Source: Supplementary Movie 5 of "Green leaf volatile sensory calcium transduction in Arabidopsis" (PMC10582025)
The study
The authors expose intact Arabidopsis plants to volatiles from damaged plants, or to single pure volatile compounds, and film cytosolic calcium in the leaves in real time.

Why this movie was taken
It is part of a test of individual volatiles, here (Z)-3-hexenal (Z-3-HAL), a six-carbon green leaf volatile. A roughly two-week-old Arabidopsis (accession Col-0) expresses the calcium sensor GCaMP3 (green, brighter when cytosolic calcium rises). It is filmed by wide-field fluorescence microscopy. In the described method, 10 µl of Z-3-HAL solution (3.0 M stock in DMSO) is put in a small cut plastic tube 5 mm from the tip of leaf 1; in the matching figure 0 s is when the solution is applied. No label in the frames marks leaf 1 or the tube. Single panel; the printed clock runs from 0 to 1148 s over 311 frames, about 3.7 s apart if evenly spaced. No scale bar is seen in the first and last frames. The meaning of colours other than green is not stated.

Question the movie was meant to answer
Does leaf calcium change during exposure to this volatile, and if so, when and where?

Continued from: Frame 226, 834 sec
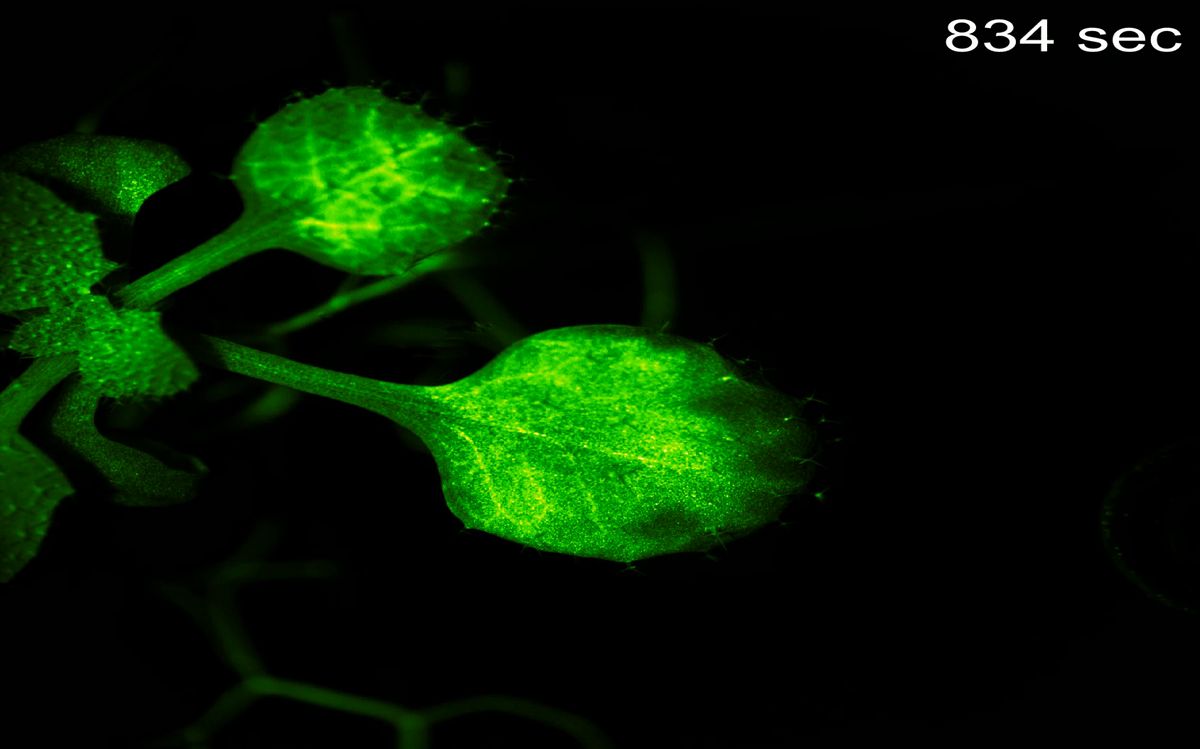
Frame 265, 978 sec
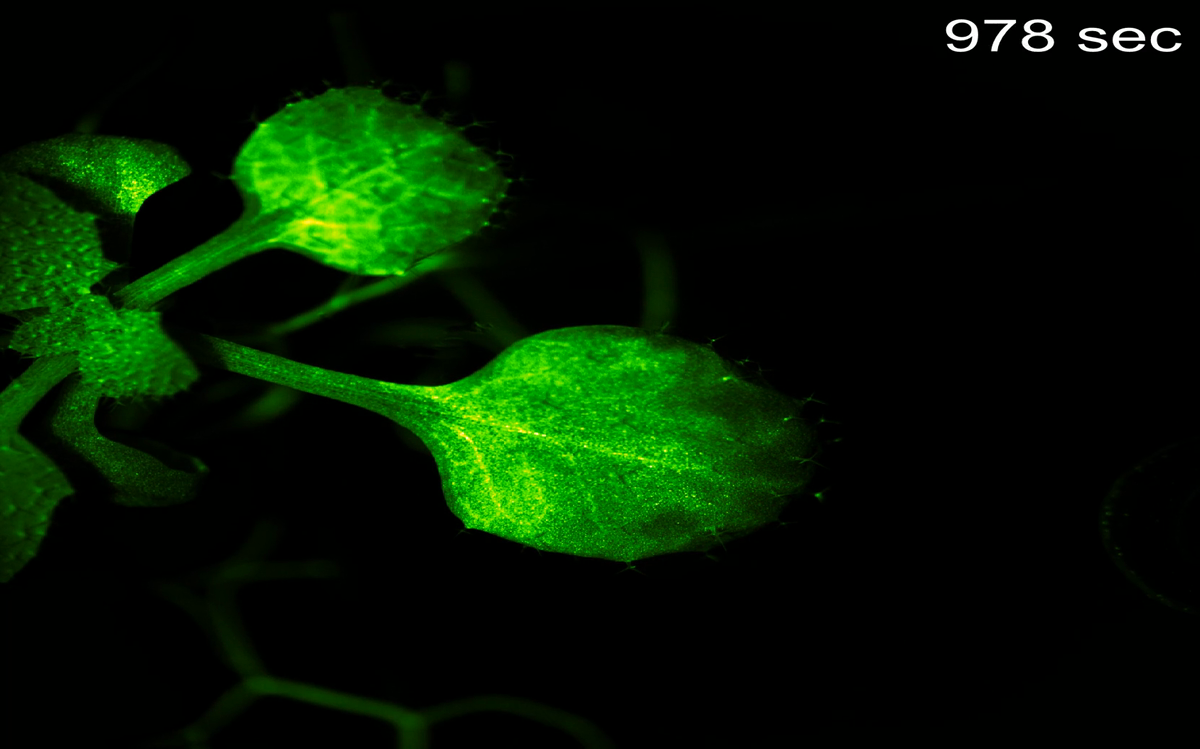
The second leaf now repeats the large leaf's sequence: its calcium peak shifts baseward as earlier responders recover, and in both leaves the rise reaches the top of the petiole. From about 890–900 s, GCaMP3 climbs in the basal tissue facing the large leaf and spreads into the petiole junction, while the central midrib and side veins finally fade. Their prolonged signal was therefore delayed, not permanent. The third leaf's outer end starts a second and larger rise at about the same time, spreading inward along the blade.

In the large leaf, mid-blade cells keep falling, leaving the petiole junction, basal midrib and a basal side vein highest. From about 930 s the upper petiole brightens too, to nearly twice its starting level beside the blade and fading out toward the stem. The dim distal zone blends into this declining tissue and lies close to its level at 0 s, which makes recovery more plausible there, though injury is not excluded.

Renewed rises far from the source argue against simple exhaustion of the vapour. Probably each region's channels desensitise after their own response, while base cells reach threshold late. The graded rise into the petioles could be late uptake or short-range relay from the blade base.

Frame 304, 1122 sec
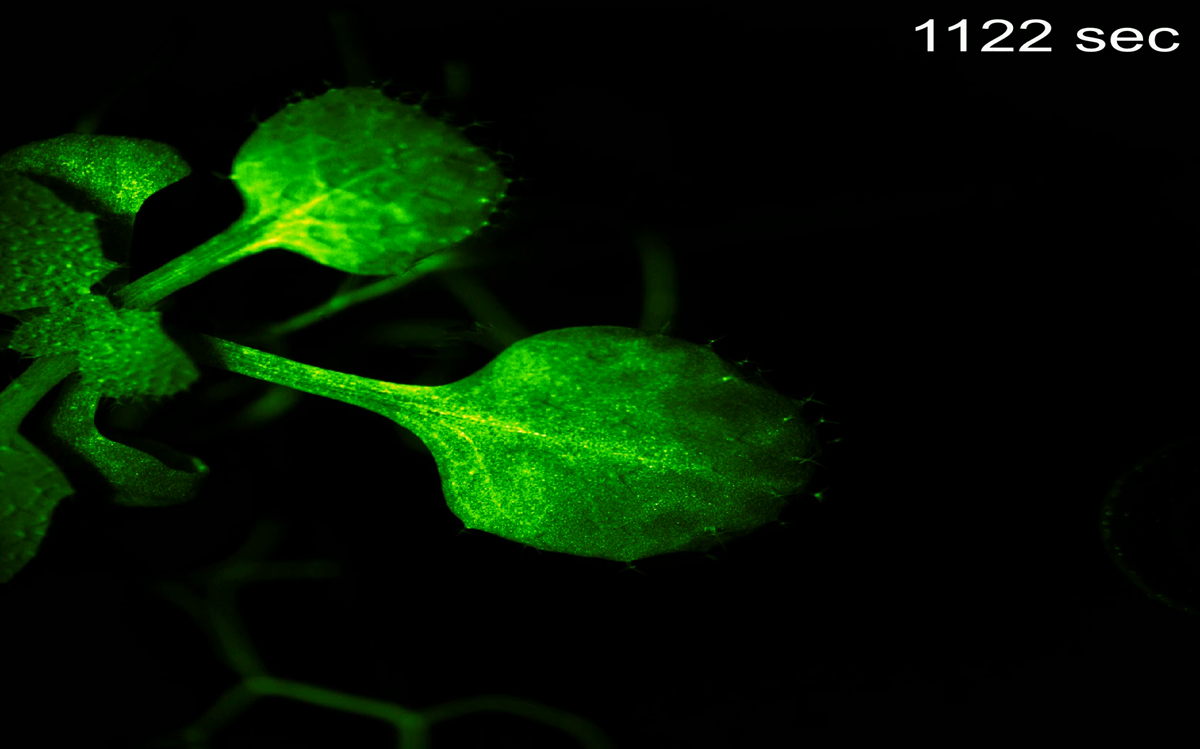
The calcium response is moving down the petioles and into a fourth leaf, so the last tissues to respond are those farthest from the large leaf's tip. In the large leaf, the rise that began at the top of the petiole travels toward the stem: GCaMP3 passes one and a half times its starting level near the blade at about 930–970 s and near the stem end at about 1040 s, and by 1122 s stands near threefold beside the blade and under twofold near the stem. The basal side vein and mid-blade fade meanwhile. The second leaf's peak narrows from its basal patch to the midrib base and upper petiole, and its distal half darkens except for persistent marginal spots.

The petiole rise takes about 100 s to pass along, whereas wound-triggered vascular waves run at roughly 100–500 µm/s (PMC9586480) and would probably cross a petiole this size faster. It could be slow relay from the blade base, or late uptake by petiole cells, which probably have fewer stomata; the frames do not separate these.

The third leaf's outer end passes a second peak near 1007 s and fades while its inner part keeps rising, repeating the outside-in order of the larger leaves. A second small smooth leaf on the other side of the rosette, probably the other cotyledon, starts to brighten at about 970–1000 s and gains roughly 40%. The young central leaves show no clear response, so a signal reaching the shoot centre is not evident.

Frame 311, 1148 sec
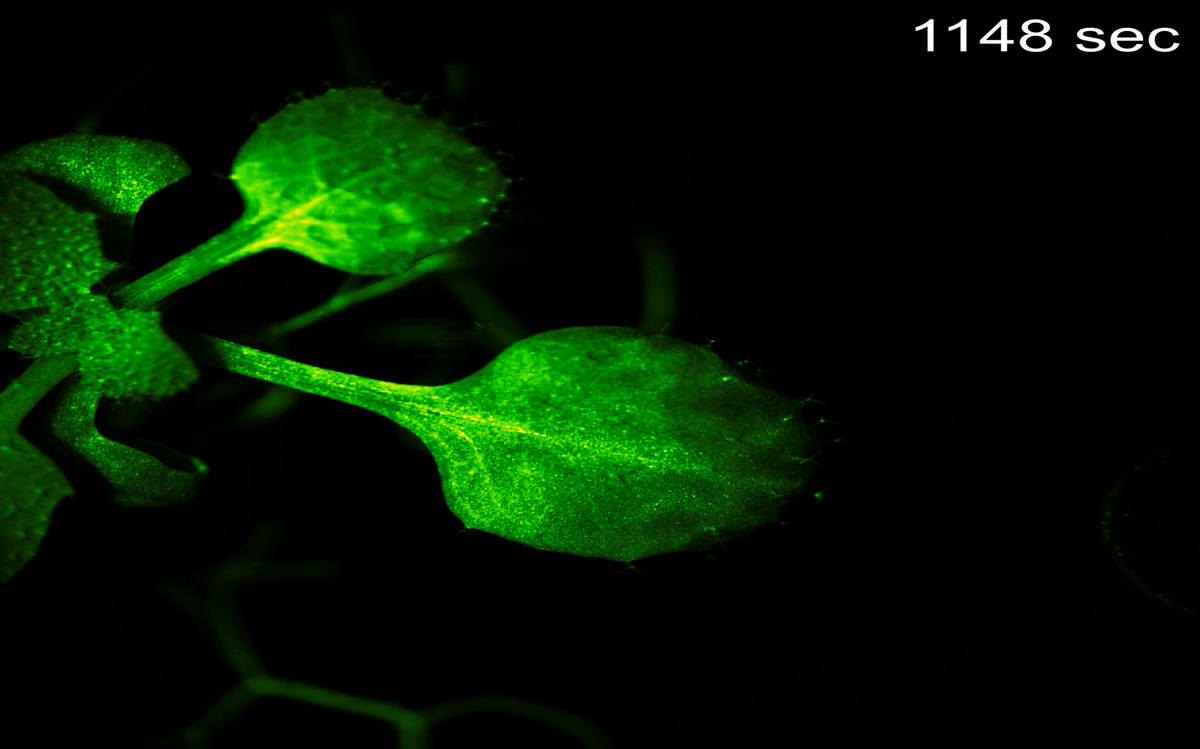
The blades are almost still over these last 26 s, but the calcium rise is still advancing along the large leaf's petiole. GCaMP3 there climbs a further 5–10%, most where the petiole nears the stem, while its edge at the blade junction and the basal midrib hold high or ease slightly. The second leaf's upper petiole also creeps up as the rest of its blade drifts down by a few per cent, with marginal spots persisting. The second small smooth leaf stays raised. Calcium entry in the blade-base cells is probably nearly balanced by pumps and exchangers, whereas entry still wins in the petiole.

The movie thus ends before the petioles peak or recover. Overall, leaf calcium did change: it rose at the large leaf's tip within about a minute, shifted baseward over many minutes, and followed a similar course later in the second leaf and in a small third one. The large leaf's distal third has come back to near its level at 0 s without dropping below it, which suits recovery better than widespread cell death. The order favours local vapour uptake, with relay possible. No solvent control appears here, so the movie alone cannot exclude a DMSO contribution. The young central leaves still show no clear response.

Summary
Plant cells keep cytosolic calcium low, so opening channels can quickly turn an outside cue into a signal, and pumps and exchangers then restore rest. At 0 s the two expanded GCaMP3 leaves are quiet; only the outer end of a small smooth leaf, probably a cotyledon, starts raised, and it dims over the first 220 s. By 44 s the large leaf's tip begins to respond, and by 130 s calcium is high across much of its distal third. The rise spreads baseward along the margins (216–456 s) and reaches the tissue beside the basal midrib by about 600 s, while the tip, already past its peak by 216 s, calms. A second leaf starts at 130–145 s at its distal veins, fills in by 600 s, then fades between the veins first. The small third leaf climbs slowly from about 312 s and steeply from 526 s, with a second rise from about 890 s. From 834 s the peaks move to the leaf bases, from about 930 s into the petioles, and from about 970 s a fourth small leaf responds. Each region therefore seems to run its own rise and recovery, probably set by local vapour uptake, with some cell-to-cell or vein relay possible. The young central leaves show no clear rise.

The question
Yes: leaf calcium changes during the exposure, and the movie shows clearly when and where. Compared with 0 s, the large leaf's tip responds by 44 s and is about five times brighter at 130 s. At 312 s its blade and the second leaf's distal half are raised; at 686 s the second leaf is bright and the large leaf's tip dim; at 1148 s the blade bases and petioles are highest, and the large leaf's petiole is still rising. The cause is answered only partly. No DMSO-only control appears in this movie, leaf 1 and the tube are unlabelled, and single-wavelength GCaMP3 gives no absolute calcium level. The order of response favours airborne delivery. The study's Supplementary Movie 7 supports it: when one leaf is exposed apart from the rest of the plant, that leaf rises about sixfold while the others stay within a few per cent of rest.

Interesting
1. The large leaf's distal zone rises, calms from about 130–216 s onward and never rises again, ending near its level at 0 s. Its cells probably recovered and may have desensitised, or the vapour may have fallen there; injury is less likely but not excluded (moderately sure). A second pulse of volatile, a touch stimulus and a viability stain would separate these.

2. Veins rise before the tissue between them in the second leaf and stay raised after it fades, in the large leaf at 456 s and the second leaf at 686–834 s. Vein-associated cells may have longer calcium entry or slower clearance, though uneven sensor expression could contribute (moderately sure of the pattern, unsure of the cause). The study's movies with tissue-specific sensors point the same way: vascular signal is still climbing at 20 min in Movie 10, whereas basal mesophyll in Movie 9 peaks near 5 min and declines, although distal mesophyll also stays raised. A ratiometric sensor in the same cell types would test it.

3. The rise enters the petioles from about 930 s and takes about 100 s to travel along the large leaf's petiole. This could be slow relay from the blade or late direct uptake (unsure). In Movies 9 and 10 the petiole stays much quieter than the blade, so a petiole rise need not follow every leaf response. Shielding the petiole from vapour, or exposing it alone, would distinguish them; glutamate-receptor-like channel mutants would test a wound-type relay.

